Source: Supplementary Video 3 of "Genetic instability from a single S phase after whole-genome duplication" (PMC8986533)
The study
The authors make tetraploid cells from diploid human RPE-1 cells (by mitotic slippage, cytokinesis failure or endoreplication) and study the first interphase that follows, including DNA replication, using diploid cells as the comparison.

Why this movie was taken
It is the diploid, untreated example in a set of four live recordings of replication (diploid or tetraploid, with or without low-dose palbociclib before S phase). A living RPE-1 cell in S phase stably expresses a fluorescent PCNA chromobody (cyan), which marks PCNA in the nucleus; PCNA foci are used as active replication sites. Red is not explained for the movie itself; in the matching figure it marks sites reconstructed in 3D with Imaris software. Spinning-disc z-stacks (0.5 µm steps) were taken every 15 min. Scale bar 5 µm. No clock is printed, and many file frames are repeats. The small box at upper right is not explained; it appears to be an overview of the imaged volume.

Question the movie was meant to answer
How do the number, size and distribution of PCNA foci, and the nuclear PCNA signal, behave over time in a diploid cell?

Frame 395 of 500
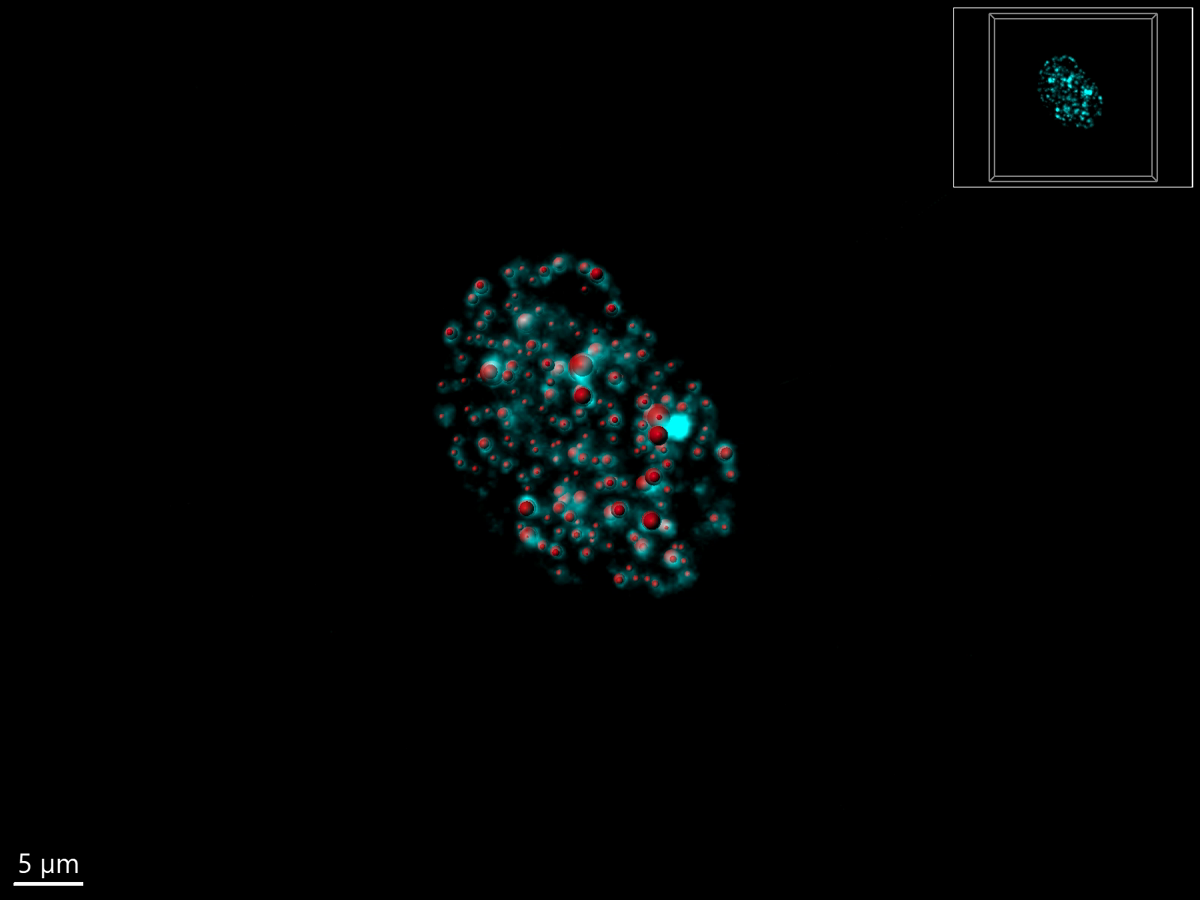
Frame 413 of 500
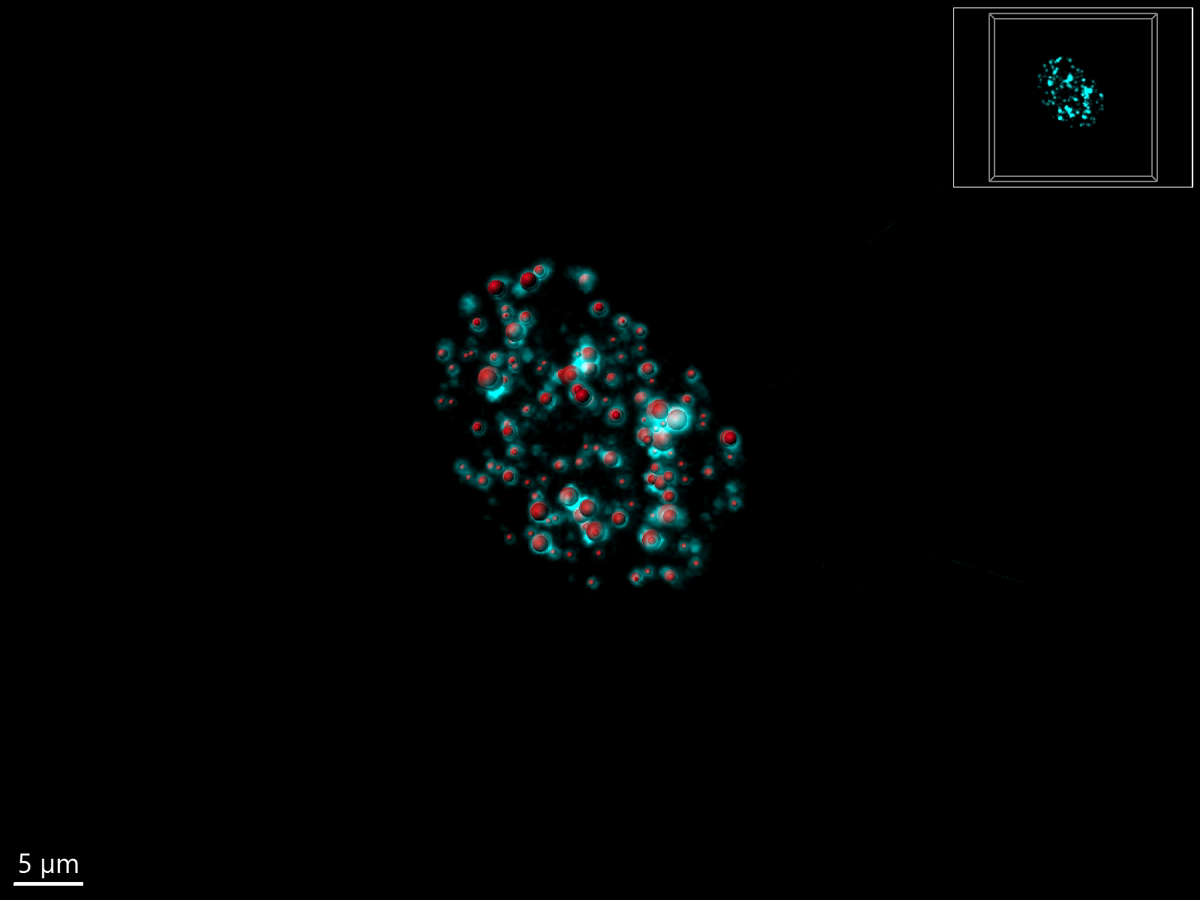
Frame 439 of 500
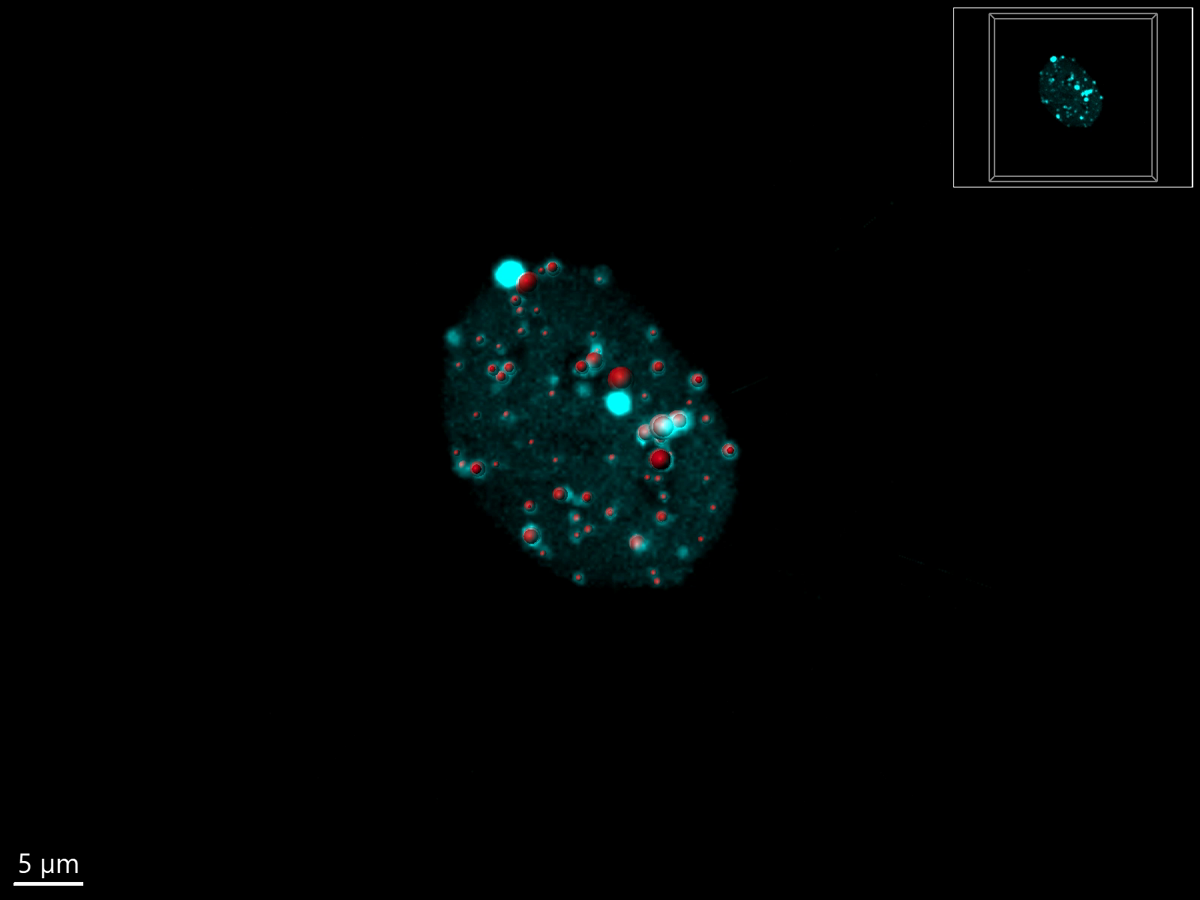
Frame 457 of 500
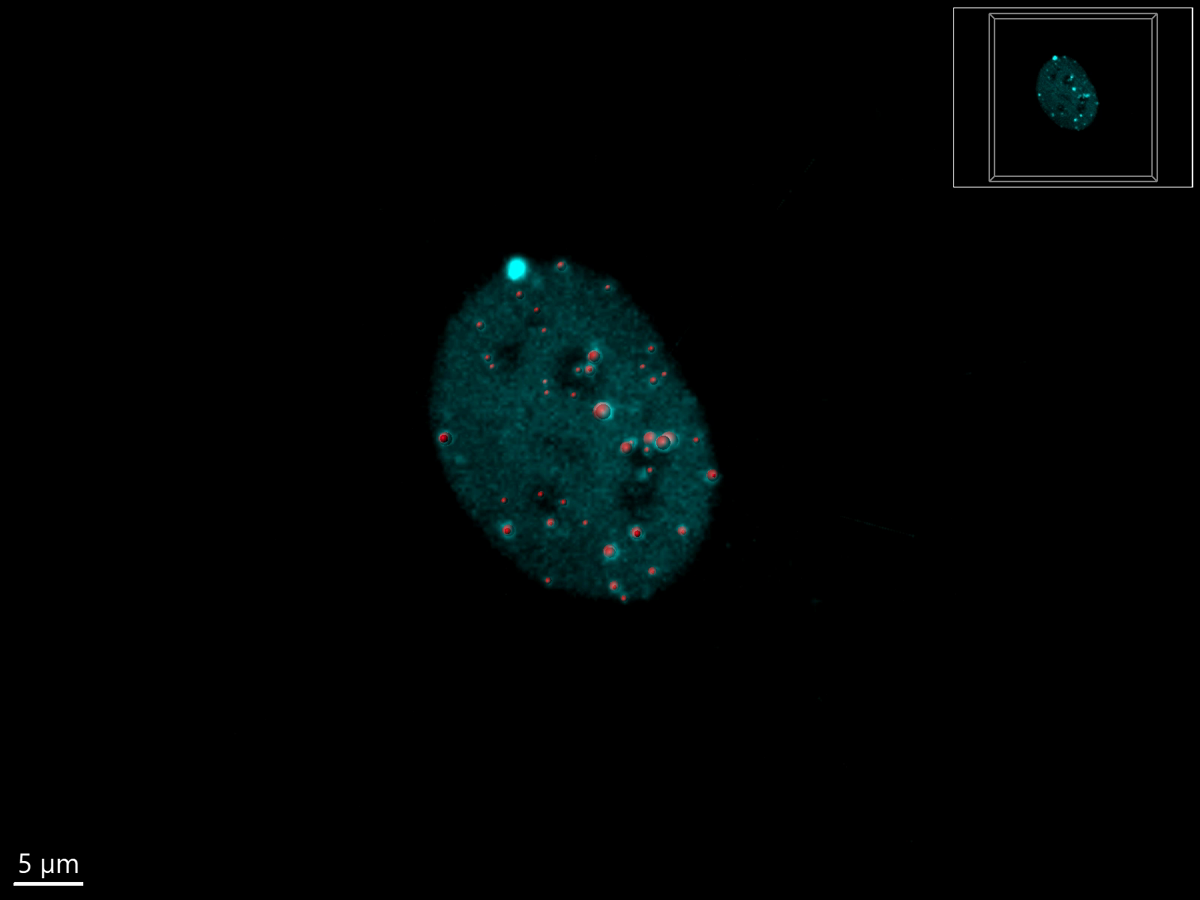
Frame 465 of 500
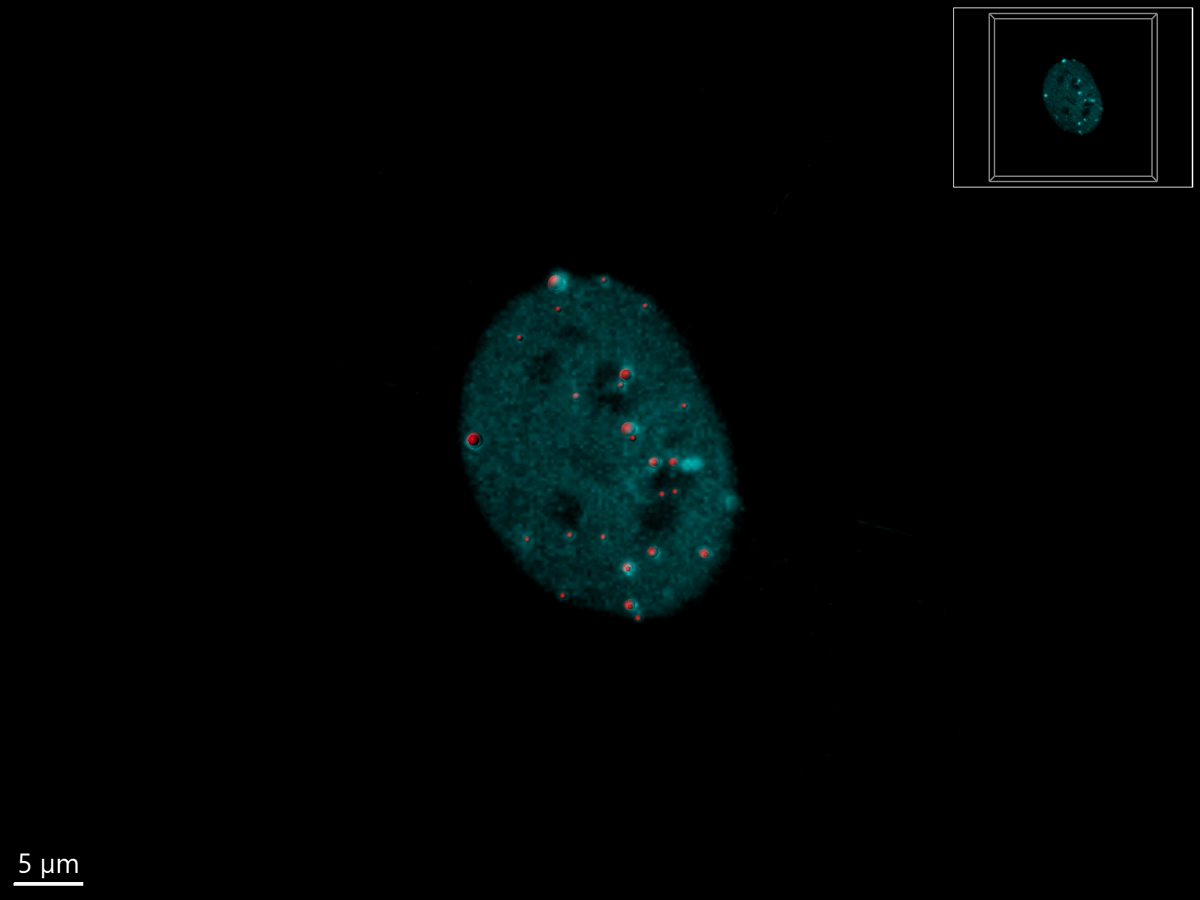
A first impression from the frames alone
Free PCNA stays near zero while site number falls, then returns within a few time points. Seen: the haze between foci is nearly gone by frame 395 and still absent at 413 and 428, although marked sites have already fallen from about 150-160 to just under 100. It reappears by 439 and fills the nucleus evenly by 457. If each finished domain simply gave its clamps back, the haze should rise as sites are lost. A delayed return looks more like a titration threshold: free PCNA is held low while remaining domains can still absorb it, then released once loading capacity falls below supply. This is inference. A display cutoff could turn a gradual rise into a sudden one. If real, even a diploid cell runs with little PCNA reserve for part of S phase, which matters for cells with doubled DNA.

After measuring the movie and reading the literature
PCNA haze fades as replication spots swell
In all four filmed nuclei, the diffuse PCNA-probe signal between replication spots fades late in DNA copying, starting before the spots begin to disappear, and then returns within about an hour or so; the movies do not need a special release threshold to explain this, but cannot rule one out.

PCNA is the clamp that holds polymerases on DNA. Here a fluorescent chromobody that binds PCNA marks replication foci, with a haze between them. The first reader saw the haze vanish late in S phase, stay away while sites were lost, then return, and proposed a release threshold.

What cannot be tested comes first. These are rendered maximum projections of deconvolved stacks. Zero means below display. Raw offsets, probe mobility and PCNA dose are out of reach, and one split-nucleus test only partly supports my reading.

Seen: the fade and return occur in 4 of 4 PCNA movies, one nucleus per condition. In the main movie inter-focus signal falls from 22 (frame 336) to 1 (406), is 5 at 424, then climbs to 16, 31, 41 and 46. Spots fall from 160 to 95 over 397-424, about 45 minutes. In 4 of 4 the fade begins before spot number peaks, so site loss does not start it. Haze stays level around bright foci at 441-450 in the main movie, so a deconvolution halo is unlikely to make the whole dip.

Inferred: late foci become fewer but larger. Bright area per spot rises to 75-81 pixels in the main movie, and in 4 of 4 summed focal signal drops later than number. The haze begins to return no later than that drop in 3 of 4. A special threshold is therefore not needed there.

Against: in Video 4 haze trails focal signal by about 20 minutes and is lower on the way down at matched signal. That fits a threshold, or the display floor, since it is the most clipped movie. Video 6 has a weak sign of the same. With focal signal and haze taken from opposite halves, focal signal predicts haze better than number in both halves in 2 of 4 (Videos 4 and 6); main is mixed and Video 5 slightly favours number. In main and Video 5 haze is much higher on the way down, so total signal is not constant. Summed displayed signal also dips before it rises.

The probe exchanges at foci in seconds in HeLa, so haze reports probe and not PCNA itself.

The paper shows the dark mid-S nucleoplasm and later uniform haze as stills, and plots number and volume only. The nearest paper opened describes fewer, larger foci and a sudden shift to uniform label. HeLa tracking finds a near-constant bound to mobile ratio, which speaks against an empty pool. I judge the event known, exchange without a threshold likeliest (about 60%), and a threshold open (about 15%).

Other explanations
1. Display floor plus deconvolution: about 65% that they shape the apparent zero, about 12% that they make the whole dip. For: Methods say stacks were deconvolved; values sit at exactly 0; summed displayed signal dips (30 to 25.6) and then rises to 35, which a conserved, unclipped pool would not do. Against as full cause: level haze round bright foci at 441-450. Tested in one movie only.
2. Titration threshold with delayed release: about 15%. For: Video 4 lag and its low haze at matched focal signal; weak sign in Video 6. Against: no lag in haze return in main, Video 5 and Video 6; in main and Video 5 haze is higher on the way down at 30-70% of peak focal signal. A display floor would mimic a threshold, and Video 4 is the most clipped movie.
3. The chromobody, rather than PCNA, is depleted: about 30%, compatible with the best reading. For: the probe binds PCNA and in HeLa turns over at foci with t1/2 1.81 s while GFP-PCNA hardly recovers. Not separable here.
4. Haze simply returns as sites end, in step with number: kept for Video 5, where number does as well as focal signal; against it, number leads the haze clearly in the other three.
5. Focus drift or bleaching: under 3%; haze later rises to twice its mid-S value and foci stay sharp.

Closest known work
Nearest: PMC4440926 (opened): PCNA chromobody in zebrafish and HeLa; foci fall in number and grow in size, then a dramatic shift from speckles to uniform nuclear label. Same event. Left as new: only a rough measurement, in 4 RPE-1 nuclei, that the haze starts fading before spot number peaks.
PMC5464964 (opened): endogenous mRuby-PCNA; foci larger and brighter, pixel-intensity spread peaks at the end of S. Free pool not isolated.
PMC3447815 (opened): 4D PCNA chromobody in HeLa; focus number and volume by Imaris; PCNA described as returning to a nucleoplasmic pool. Haze not quantified in the passages read.
PMC4725372 (opened): single-particle tracking in HeLa; bound to mobile PCNA ratio almost constant through S (3 late-S cells). Speaks against an empty pool, and also does not fit a large late-S swing of free PCNA as in my own reading.
PMC11765805 (opened): ~59 trimers per fork, ~4000 forks, ~865,300 trimers in HeLa; by my arithmetic ~27% bound. Different cell line.

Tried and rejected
Spot number as the start signal: haze falls before number peaks in 4 of 4. Deconvolution halo: no dark ring at 441-459, main only. Saturation: about 1% at most, main. My own stronger claim, that haze follows focal signal and not number in general: narrowed after the split-nucleus test (2 of 4 clear, 1 mixed, 1 against). My earlier statement that Video 6 shows no sign of a plateau: withdrawn. With red spheres left unfilled, the advantage of focal signal in main almost vanishes (-0.65 v -0.63). First measurement script returned nothing and was rewritten. Videos 1 and 2 not opened, as they carry no PCNA. Searches for late-S exhaustion of free PCNA gave no direct report.

